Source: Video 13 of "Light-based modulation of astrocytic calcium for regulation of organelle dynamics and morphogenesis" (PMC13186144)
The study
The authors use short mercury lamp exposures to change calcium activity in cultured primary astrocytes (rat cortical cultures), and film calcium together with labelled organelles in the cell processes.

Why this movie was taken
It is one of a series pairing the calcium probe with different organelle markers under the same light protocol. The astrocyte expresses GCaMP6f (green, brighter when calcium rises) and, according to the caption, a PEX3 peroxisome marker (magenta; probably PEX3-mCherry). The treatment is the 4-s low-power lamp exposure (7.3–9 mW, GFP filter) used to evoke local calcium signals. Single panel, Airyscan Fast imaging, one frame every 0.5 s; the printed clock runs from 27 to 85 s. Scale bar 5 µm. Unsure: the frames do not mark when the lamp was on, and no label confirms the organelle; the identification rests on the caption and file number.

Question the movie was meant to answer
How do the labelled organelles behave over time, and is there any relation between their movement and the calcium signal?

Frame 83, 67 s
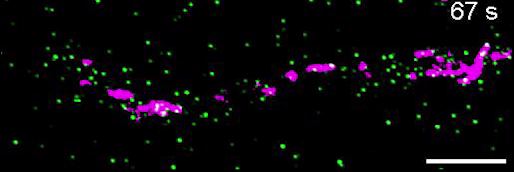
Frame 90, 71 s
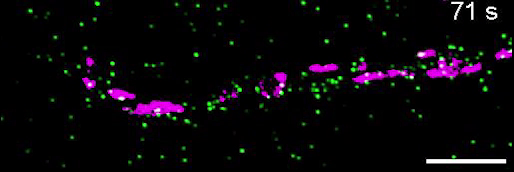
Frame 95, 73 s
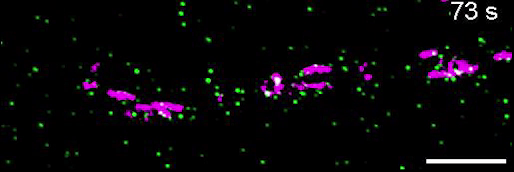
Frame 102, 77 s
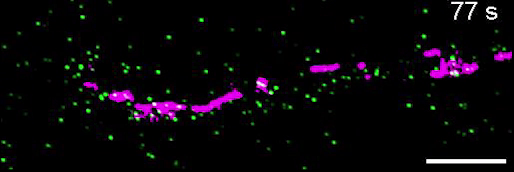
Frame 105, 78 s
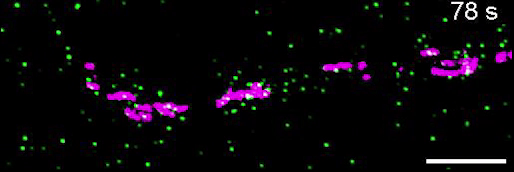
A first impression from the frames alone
A tubule about 4 µm long runs near 2 µm/s as one body, then reverses at about half speed. Frames: a curved tubule enters at 65–66 s, passes the cluster, a parked rod and the middle organelle, and follows the process to the bend by 76–77 s. It then heads back. It shortens to about 2.5 µm near the rod and lengthens again. GCaMP6f stays at baseline. Established knowledge: resting mammalian peroxisomes are usually small, and long-range runs are rare. Inference: motors pull a flexible tubule, with opposing motors taking over at the turn. The shape leaves open an unusually elongated peroxisome, a mitochondrion, or a marker overexpression effect. The run starts about 30 s after the calcium transient, so the two are not linked here.

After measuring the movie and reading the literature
One long organelle runs, backs up, then parks
In one film of a rat astrocyte process, one 4-µm-long organelle carrying a peroxisome marker glides about 2 µm per second for at least 15 µm, backs up less than 2 µm at about half that speed and stops over another organelle, a run the paper already plots in its own figure.

What is untested comes first. No inhibitor, tubulin label or second organelle marker accompanies this film, so motors, tracks and the identity of the organelle are inferred. The count is one organelle, one run and one turn in one movie.

Seen: a long body enters at the upper right at about 65 s, merges visually with a cluster for about 4 s, emerges as a separate body about 4 µm long and follows the process to the bend by 76-77 s. Its leading tip averages 1.98 and its trailing tip 1.84 µm/s, with local values of 1.5-2.3. The run is resolved over about 15 µm, or about 22 µm if the stretch inside the cluster is bridged. Area is similar before and after it crosses the middle organelle, which stays behind. Calcium stays at baseline, by a measure that rises sevenfold in the earlier transient.

Two parts of the first description need trimming. The 'shortening' is a threshold effect: with a lower threshold the body is still about 4 µm long while it is dim. The return runs at about 1.1 µm/s but covers less than about 2 µm, after which the body lies over the middle organelle until the film ends. Overlap does not show docking.

Evidence against a simple motor switch: both tips can be followed in only one interval of the return, and a parked rod moves about 0.9 µm the same way in the same second, while the clusters at both ends stay put. Recoil, or a local shift of the tracks, could contribute.

A fast 4-µm runner with a turn appears in 0 of 4 comparison movies measured. The other PEX3 movie, 1 of 1, has a slower rod of about 3-3.6 µm that also turns, in a crowded area. Width does not distinguish PEX3 from mitochondrial movies, so a mitochondrion carrying the marker remains possible.

The source paper already plots the run: Fig. 3 O is this video's kymograph, with a streak at about 69-76 s over about 15 µm and a parked block at its end. Its text reports no calcium response and no directional preference of peroxisomes. The passages read do not describe the length, speed or turn.

The nearest known result is the neuronal study in which about 10% of peroxisomes make long runs and mobile ones go back and forth. Fast runs in other cells, elongated peroxisomes and elongated astrocyte clusters with directed tracks are also known. What remains is one attractive example, with unconfirmed identity. Interest is low.

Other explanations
1) Mitochondrion, or partly mitochondrial body with mistargeted overexpressed PEX3 (about 0.25-0.3; compatible with motor transport). For: 4 µm rod; median width does not separate PEX3 from mito movies (V13 0.46, V12 0.38, V7 mito 0.38 µm); V7 has long moving bodies. Against: V7 mitochondria are longer (90th percentile 6.8 vs 3.2 and 3.7 µm for PEX3). No co-label. 2) Elongation from PEX3 overexpression (about 0.3 as contributor; untested). 3) Two organelles linked by eye (about 0.05 after the cluster; about 0.1 for the entry part, because frames 81-88 are unresolved). 4) Elastic recoil at the bend as cause of the back-step (about 0.2): the tip reaches the cluster at frame 101 and turns at once; the one resolvable interval shows unchanged length, which favours translation but is only one interval. 5) Local shift of tracks or cytoplasm, or pulling by a neighbour (about 0.25): the parked rod moves about 0.9 µm right in the same 1 s while both clusters stay. 6) Whole-field drift (<0.02): clusters fixed.

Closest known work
Nearest: PMC6307868 (opened): about 10% of hippocampal-neuron peroxisomes run 10 µm or more, and most mobile ones go back and forth along neurites. Same: long runs and reversals in a process. Differs: neurons, lower averaged speeds. What is left as new: only one example in an astrocyte, of a 4-µm body, with identity unconfirmed. PMC4882512 (opened): 10-15% fast saltatory peroxisomes in axon-like processes. PMC5888202 (opened): kinesin/dynein bidirectional movement, elongated peroxisomes, MIRO1 pulling, elastic retraction. PMC7001505 (opened): about 10% long-range runs cited as the current view; Miro controls size and shape. PMC2975642 (opened): long-range bidirectional saltations, oscillation, arrest. PMC12631801 (opened): live primary rodent astrocytes; peroxisomes larger, sometimes in elongated clusters, more directed but slower than in neurons; nearest for cell type. PMC6284566 (opened): short Miro1 review.

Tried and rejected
Real contraction near the rod: rejected by a threshold series. Hand-off between organelles: not supported by streak and area. Duplicate frames in the event: none. Whole-field drift at the turn: rejected by fixed clusters, but the parked rod moves with the traveller. Calcium link: no rise during the run. Identity by width: does not separate PEX3 from mito. Searches on peroxisome tubule runs, PEX3 overexpression and PEX3 mistargeting gave no direct match.

